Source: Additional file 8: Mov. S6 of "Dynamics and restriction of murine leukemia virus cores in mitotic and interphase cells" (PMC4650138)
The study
The authors use live-cell imaging of fluorescently labelled murine leukemia virus (MLV) to study early steps of infection in human and mouse cells that are in interphase or arrested in mitosis.

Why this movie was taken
It is the late time point of a series on unsynchronized, drug-untreated interphase cells. The cells are U/R/EMTB-mCherry: human U2OS osteosarcoma cells expressing the MLV receptor and a microtubule-binding mCherry fusion. They were exposed to virions carrying GFP-p12 in the core and the lipophilic dye DiD in the viral membrane; unbound virus was washed off after about 2 h, and the cells were filmed at 24 h postinfection. Green: viral cores (GFP). Red: DiD. Blue: microtubules (EMTB-mCherry). Red and blue are pseudocolours. Not every virion carries detectable DiD. Single panel, spinning-disc confocal, 100 frames at about 0.4 frames per second; the printed clock runs from 00:00 to 03:50 (min:s). Scale bar 10 µm.

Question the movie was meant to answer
At 24 h after infection, where are the core and DiD signals, how do they relate to each other, and how does each behave over time?

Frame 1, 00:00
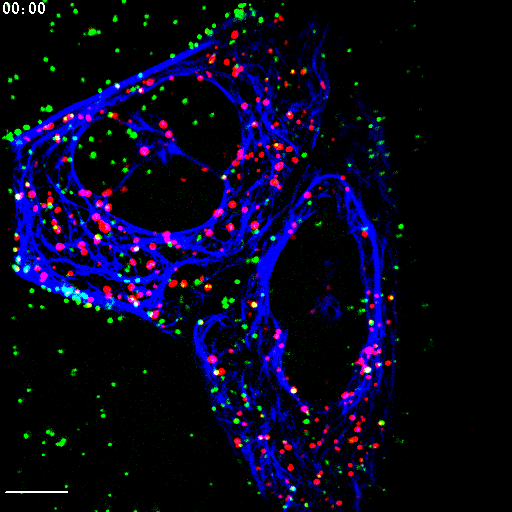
These are interphase U2OS cells whose EMTB-mCherry-labelled microtubules weave through the cytoplasm and bundle around large, microtubule-free nuclei; no mitotic spindle is visible. MLV enters when its envelope fuses with a cell membrane, leaving lipid behind and releasing a core that carries p12 and the reverse-transcribing genome. From other work, cores cannot cross an intact nuclear envelope and reach chromatin, where p12 tethers them, only when mitosis breaks it down [PMC3531515]. A nucleus that has stayed in interphase should therefore lack cores, but unsynchronized cells may have divided within these 24 h. The movie probes where GFP-p12 cores and viral-membrane DiD end up, and whether they still move together.

The two labels are now largely separate. DiD fills many round cytoplasmic bodies, often larger than the core spots and concentrated near the nuclei and along microtubules, probably late endosomes or lysosomes that collected viral lipid. Some carry GFP-p12, perhaps virions that never escaped. Many cores lack DiD, but this does not prove fusion: particles on the cell-free substrate also show GFP alone. Other cores cluster at the cell edges and may still be outside.

One nucleus is nearly free of cores. The other has several within its outline, alongside crossing microtubules and DiD bodies, so these probably lie above, below or in a nuclear fold. Motion cannot be judged yet.

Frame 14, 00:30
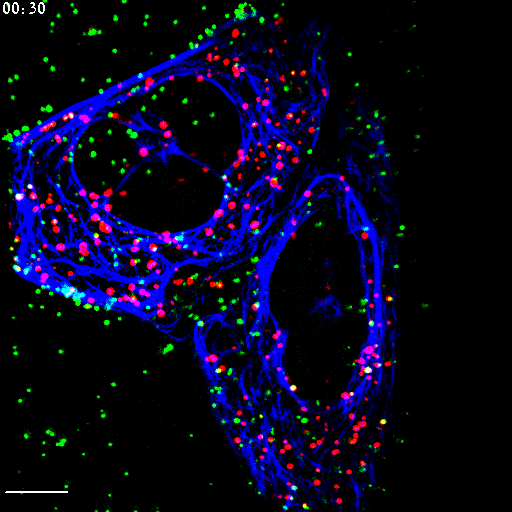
Over these 30 seconds the cytoplasmic cores prove the more mobile population, while most DiD bodies barely shift. Between the microtubules below the upper nucleus, and in the sparse cytoplasm where the two cells meet, GFP-p12 spots rearrange from one frame to the next, and several lie against microtubules at the nuclear rim where none were before. Crowding prevents following individual cores, so motor transport cannot be told from diffusion or carriage inside vesicles. DiD bodies mostly jiggle or creep a micron or two, as expected for crowded late endosomes or lysosomes. One in the contact region carries a small GFP-p12 spot at first but is nearly bare around 00:18 to 00:23; by 00:25 a second DiD body lies against it, with GFP-p12 on or between the two. Intermittent overlap like this fits passing cores better than virus locked inside.

Cores within the upper nucleus's outline hold their positions, as do those on the glass. Cores left in a nucleus after mitosis mostly regain movement, with a minor fraction staying on chromatin [PMC3531515], so this stillness fits particles stuck beneath the cell better. Just outside the cell edge a GFP-p12 clump shows in one frame at 00:25 and again farther out at 00:30, probably loose extracellular virus drifting through focus. Nearby, peripheral microtubules bow outward into a loop.

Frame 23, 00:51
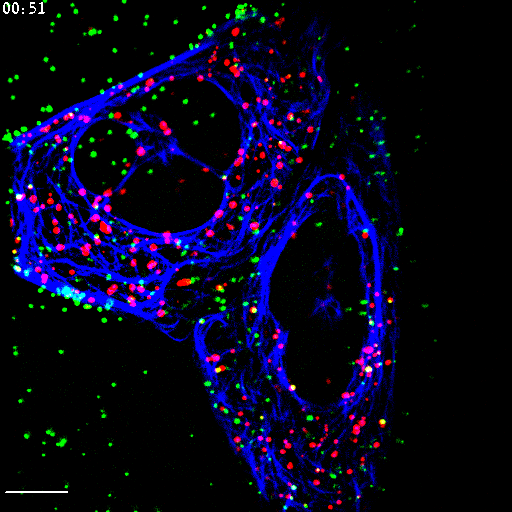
Two DiD bodies in the sparse cytoplasm between the cells come together. They start as neighbours, touch by about 00:41 and remain one elongated shape at 00:51. Late endosomes and lysosomes are known to dock and fuse, and that would pool viral lipid into fewer, larger bodies. Because two lobes remain, though, this could be tethering or overlap without fusion.

GFP-p12 behaves differently around them. Cores appear beside the pair at 00:32, are mostly gone by 00:37 and return by 00:44, while the DiD persists. This supports free or separately carried cores passing by or moving in and out of focus, rather than a stable shared compartment. The two touching DiD bodies deeper in the contact region keep some GFP-p12 throughout, but it sits now on one, now between them, so it may be a core docked there or several cores visiting in turn.

The GFP-p12 clump outside the cell vanishes within about two seconds, which strengthens the case for loose extracellular virus. Cores within the upper nucleus's outline still hold position, and neither nucleus visibly gains any.

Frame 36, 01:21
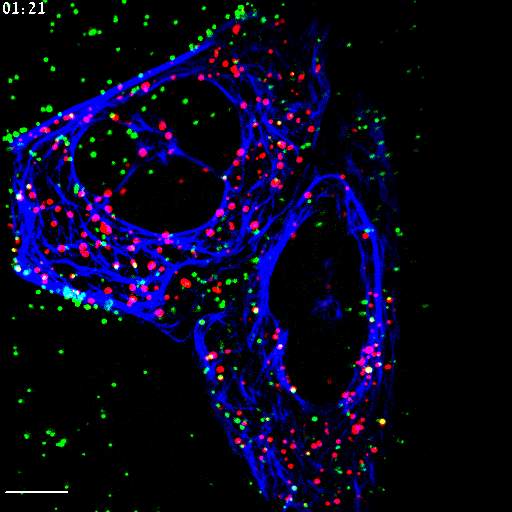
The two DiD bodies deeper in the contact region between the cells, which had kept GFP-p12 on or between them until now, start to lose and regain it. The labels overlap until about 01:09; the bodies are nearly bare at 01:12, strongly overlapped again at 01:14, and mostly bare from 01:16 to 01:21, with separate cores close by. Cores docking briefly, or crossing in projection, explain such alternation better than virus trapped inside. Fusion at any of these moments would be an over-reading, because a DiD body is far larger than one virion. Other double-labelled bodies, at the lower nucleus's rim and the cell's outer edge, keep both labels and barely move, so they remain better candidates for retained virus.

The joined DiD pair turns as a unit and becomes more compact by 01:21. That favours firm tethering or fusion over chance overlap, although rotation could also hide one lobe.

Cytoplasmic cores keep reshuffling around a nearly unchanged microtubule network, while those within the upper nucleus's outline and along the cell edges stay put.

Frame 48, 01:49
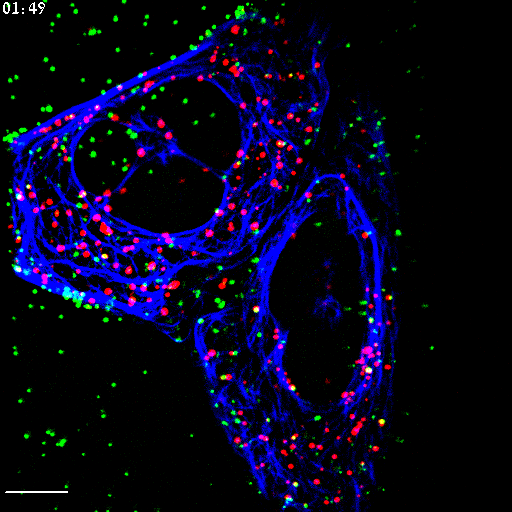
The joined DiD pair in the sparse cytoplasm travels as one unit toward the upper cell's microtubule bundle. It holds still until about 01:30, moves about 2 µm by 01:40, mostly between 01:33 and 01:37 at roughly 0.4 µm/s, then stays beside the bundle. A short run followed by a stop could be motor-driven, as is known for late endosomes and lysosomes, but slow cytoplasmic drift would also fit. On arrival the pair is drawn out and tapered, its narrow end reaching a small DiD body already at the bundle. Moving together and keeping its total size supports firm tethering or fusion; its outline cannot tell which.

The DiD bodies deeper in the contact region, mostly bare at 01:21, meet GFP-p12 cores again on and off from 01:23 to 01:37, then are almost bare by 01:49. Cores likewise gather on and beside a DiD body at the lower cell's edge around 01:33 to 01:37 and soon disperse. These repeated brief contacts support independently moving cores rather than a shared compartment. Double-labelled bodies at the lower nucleus's rim keep both signals, still consistent with retained virus. Cores within the upper nucleus's outline remain fixed.

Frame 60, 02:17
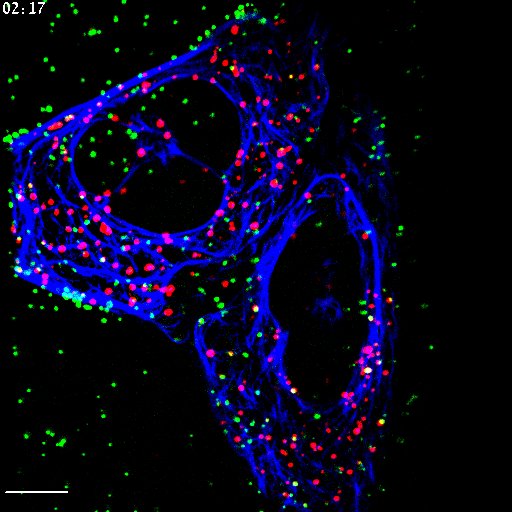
The joined DiD pair settles against the end of the upper cell's microtubule bundle, shifting only about another micron, and runs into other DiD bodies already there. From about 02:03 it touches small bodies along the bundle, including one just below, and by 02:17 they form one continuous DiD outline in which the pair's own two parts can no longer be told apart. The earlier run has thus ended in a crowd, as expected if late endosomes or lysosomes bind microtubules and gather at the same site, though packing alone could also hold them.

The DiD body deeper in the contact region again gains GFP-p12 at about 01:58 and 02:08 and is bare by 02:17. A DiD body at the upper nucleus's rim likewise shows GFP-p12 at 01:49 and 02:03, but not at 01:54 or 02:17. Brief overlap is therefore not confined to the sparse cytoplasm, and a single frame overstates how many cores share a compartment with DiD.

By contrast, a small body among the microtubules below the upper nucleus keeps both labels and barely moves, as do several around the lower nucleus. These probably retain unfused virus, although core debris in lysosomes could look the same. Cores within the upper nucleus's outline remain fixed, with no visible nuclear entry.

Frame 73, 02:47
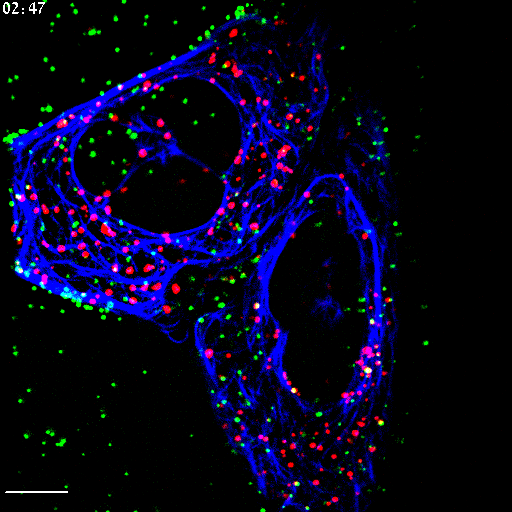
An oval DiD body pulls away from the cluster at the end of the upper cell's microtubule bundle. It separates at about 02:35 to 02:38 and by 02:47 has shifted a little over a micron back into the sparse cytoplasm. It is smaller than the joined pair was, and a DiD body about half the pair's size now stays in the bundle, so the pair may have come apart, or compacted and left as one; the crowding hides which. Either way the contact was reversible, as expected for late endosomes or lysosomes that switch between binding and releasing microtubules, though local cytoplasmic movement could also displace it.

The small double-labelled body among microtubules below the upper nucleus also moves: between about 02:19 and 02:26 its DiD and GFP-p12 travel together for about 2 µm, leaving nothing behind, and stop against a larger DiD body, where the GFP-p12 stays. This is the clearest sign here of core and viral membrane moving as a unit, probably virus inside an endosome.

A DiD body inside the lower cell's edge shows GFP-p12 in only one frame, at 02:31, another transient pairing. Bodies around the lower nucleus keep both labels and remain good candidates for retained virus. Cores within the upper nucleus's outline stay fixed.

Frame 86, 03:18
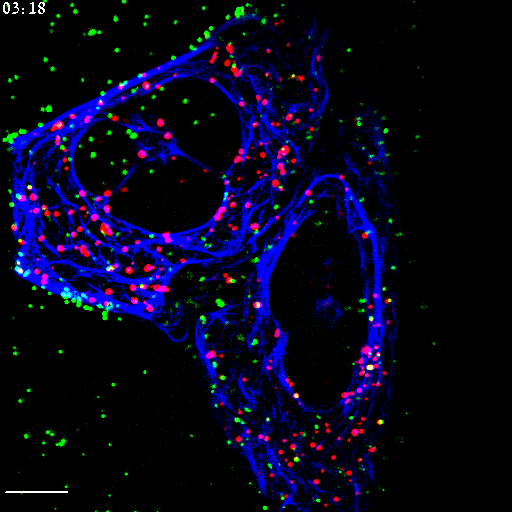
Several DiD bodies now move inward, away from the upper cell's edges. The oval body returns to the end of the microtubule bundle, travelling about 1.5 µm between 02:49 and 02:59, then stops against the DiD body there. A second body, lower on the upper cell's edge, waits until about 03:01, then moves almost 3 µm into the bundle by 03:18. Near the upper cell's tip another body travels almost 3 µm toward the nucleus, mostly between 02:57 and 03:08. Because the bundle barely shifts and the runs start at different times, microtubule motors are more likely than general drift. Dynein, known to carry late endosomes and lysosomes inward, is plausible, but microtubule polarity is not visible here.

The body at the lower edge shows GFP-p12 at 03:01 but is bare by 03:08 as it enters the bundle, so the core did not accompany it. A DiD body between the cells acquires GFP-p12 from a core beside it at about 03:11 to 03:13, probably one more passing contact. Double-labelled bodies beside the lower nucleus keep both signals, and cores within the upper nucleus's outline remain fixed.

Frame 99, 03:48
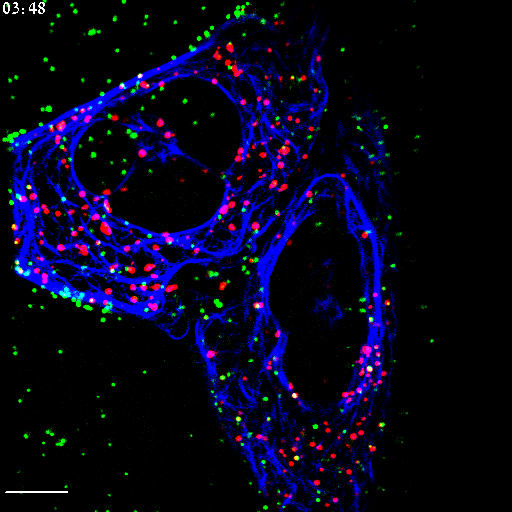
The DiD bodies reverse direction as well as run inward. The oval body at the end of the microtubule bundle, now more elongated, moves over 1 µm back into the sparse cytoplasm by about 03:25 and then stops, while the DiD body it had touched stays in the bundle. It matches the body that left and returned earlier in size, so one body probably makes the whole round trip. Such independent back-and-forth motion is known for late endosomes and lysosomes, which carry opposing kinesin and dynein motors [PMC9452499], so it qualifies my dynein suggestion, though release followed by drift also fits.

The DiD body between the cells keeps GFP-p12 beside or over it until about 03:39 but is nearly bare by 03:48, a longer contact than most. Another beside the upper nucleus carries GFP-p12 until about 03:29 and is bare from 03:31, with the spot shifting across its surface in between. Bodies around the lower nucleus keep both labels.

Overall, most cores and DiD move separately, with a minority stably paired. Cores within the upper nucleus's outline remain fixed and no nuclear entry is visible, consistent with interphase restriction, although under four minutes cannot prove it.

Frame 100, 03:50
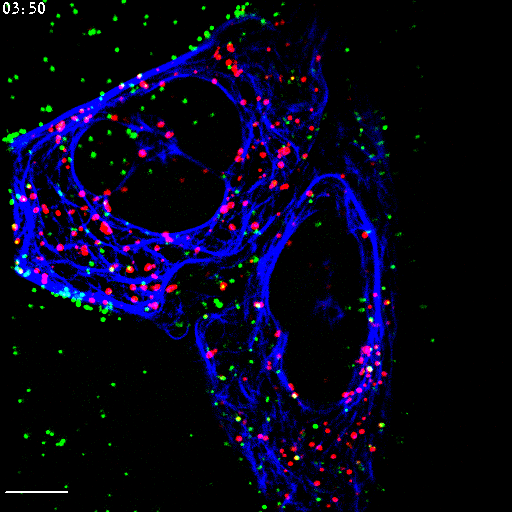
Over this last two-second step, the GFP-p12 cores reshuffle while the DiD bodies hardly move, so the cores still change position faster than the late endosomes or lysosomes that probably hold the viral lipid. The DiD body between the cells, almost bare at 03:48, again has GFP-p12 over it, and a pair of cores just above it has gone. One of those cores may have moved onto the body, but an out-of-focus core returning would look the same. My 03:48 reading that their contact had ended was therefore premature.

Among the microtubules below the upper nucleus, a core that lay beside a DiD body now overlaps it, which one frame cannot distinguish from passing contact. The elongated DiD body at the bundle's end stays put, and double-labelled bodies beside the lower nucleus keep both signals. Cores within the upper nucleus's outline remain fixed, with no sign of nuclear entry.

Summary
MLV cores enter by membrane fusion, leaving envelope lipid behind; other work shows they need mitosis to reach chromatin [PMC3531515]. In these interphase U2OS cells, GFP-p12 cores and viral DiD were already largely separate at 00:00. DiD occupied round cytoplasmic bodies, probably late endosomes or lysosomes, mostly around the nuclei and among microtubules. Cytoplasmic cores reshuffled every few seconds, while most DiD bodies only jiggled. A few moved farther: two joined between the cells by 00:51, travelled to the upper cell's microtubule bundle (01:30–01:40) and merged into a cluster of DiD bodies by 02:17. An oval body, the pair or part of it, then left by 02:47, returned by 02:59 and backed out again by 03:25. Such runs and pauses suggest motors, without proving them. Cores met many DiD bodies only briefly, but bodies beside the lower nucleus and at the cells' outer edges kept both labels to 03:50, and one small double-labelled body moved 2 µm as a unit (02:19–02:26). The microtubule network and nuclei stayed essentially unchanged. Cores within the upper nucleus's outline remained fixed, and no nuclear entry was visible.

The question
Partly answered. Frames 00:00 through 03:50 clearly show cores in the cytoplasm, along cell edges and on the glass, and DiD mainly in larger cytoplasmic bodies. About a fifth of core spots overlap DiD at any moment, against under a tenth expected by chance, and only some 10–15% of DiD spots carry GFP-p12. In the study's 75-min recording of another cell, about 40% of cores overlap DiD and about three-quarters of DiD spots carry GFP-p12, so the labels are much less associated by 24 h. Some overlaps here are transient (01:09–01:37, 01:58–02:17, 03:11–03:50), whereas bodies beside the lower nucleus remain double-labelled throughout. Cytoplasmic cores rearrange faster; DiD bodies mostly jiggle, with occasional short runs. Lack of DiD does not prove fusion, since some virions were never detectably labelled and some edge cores may be extracellular. Crowding and the single plane prevent reliable core tracking, and nuclear exclusion is supported but unproven, because fixed cores underlie or occupy one nuclear outline.

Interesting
1. Cores repeatedly meet and leave the same small group of DiD bodies between the cells (00:00–02:17), and similar contacts recur there to 03:50. This could mean transient docking or chance overlap. Confidence is high for repeated overlap, low for binding. Fast three-dimensional tracking, compared with randomised positions, would test it; an endosome or lysosome marker would identify the bodies.

2. Microtubules and DiD bodies cross the upper nucleus's outline along a persistent line, which may mark a nuclear fold, while cores there stay as still as those on glass. Most cores left in nuclei after mitosis regain movement [PMC3531515], so these probably lie beneath the cell; a fold is moderately likely. Z-stacks with lamin and chromatin labels would separate a fold, trapped particles and truly nuclear cores.

3. Peripheral microtubules at the upper cell's edge bow by about 00:20 and curl into a U-shaped hook by about 02:47, which persists to 03:50. Local edge retraction or motor forces could buckle them. The shape change is clear, its cause uncertain. Membrane imaging with myosin or dynein inhibition, plus cells expressing less EMTB, would test this.

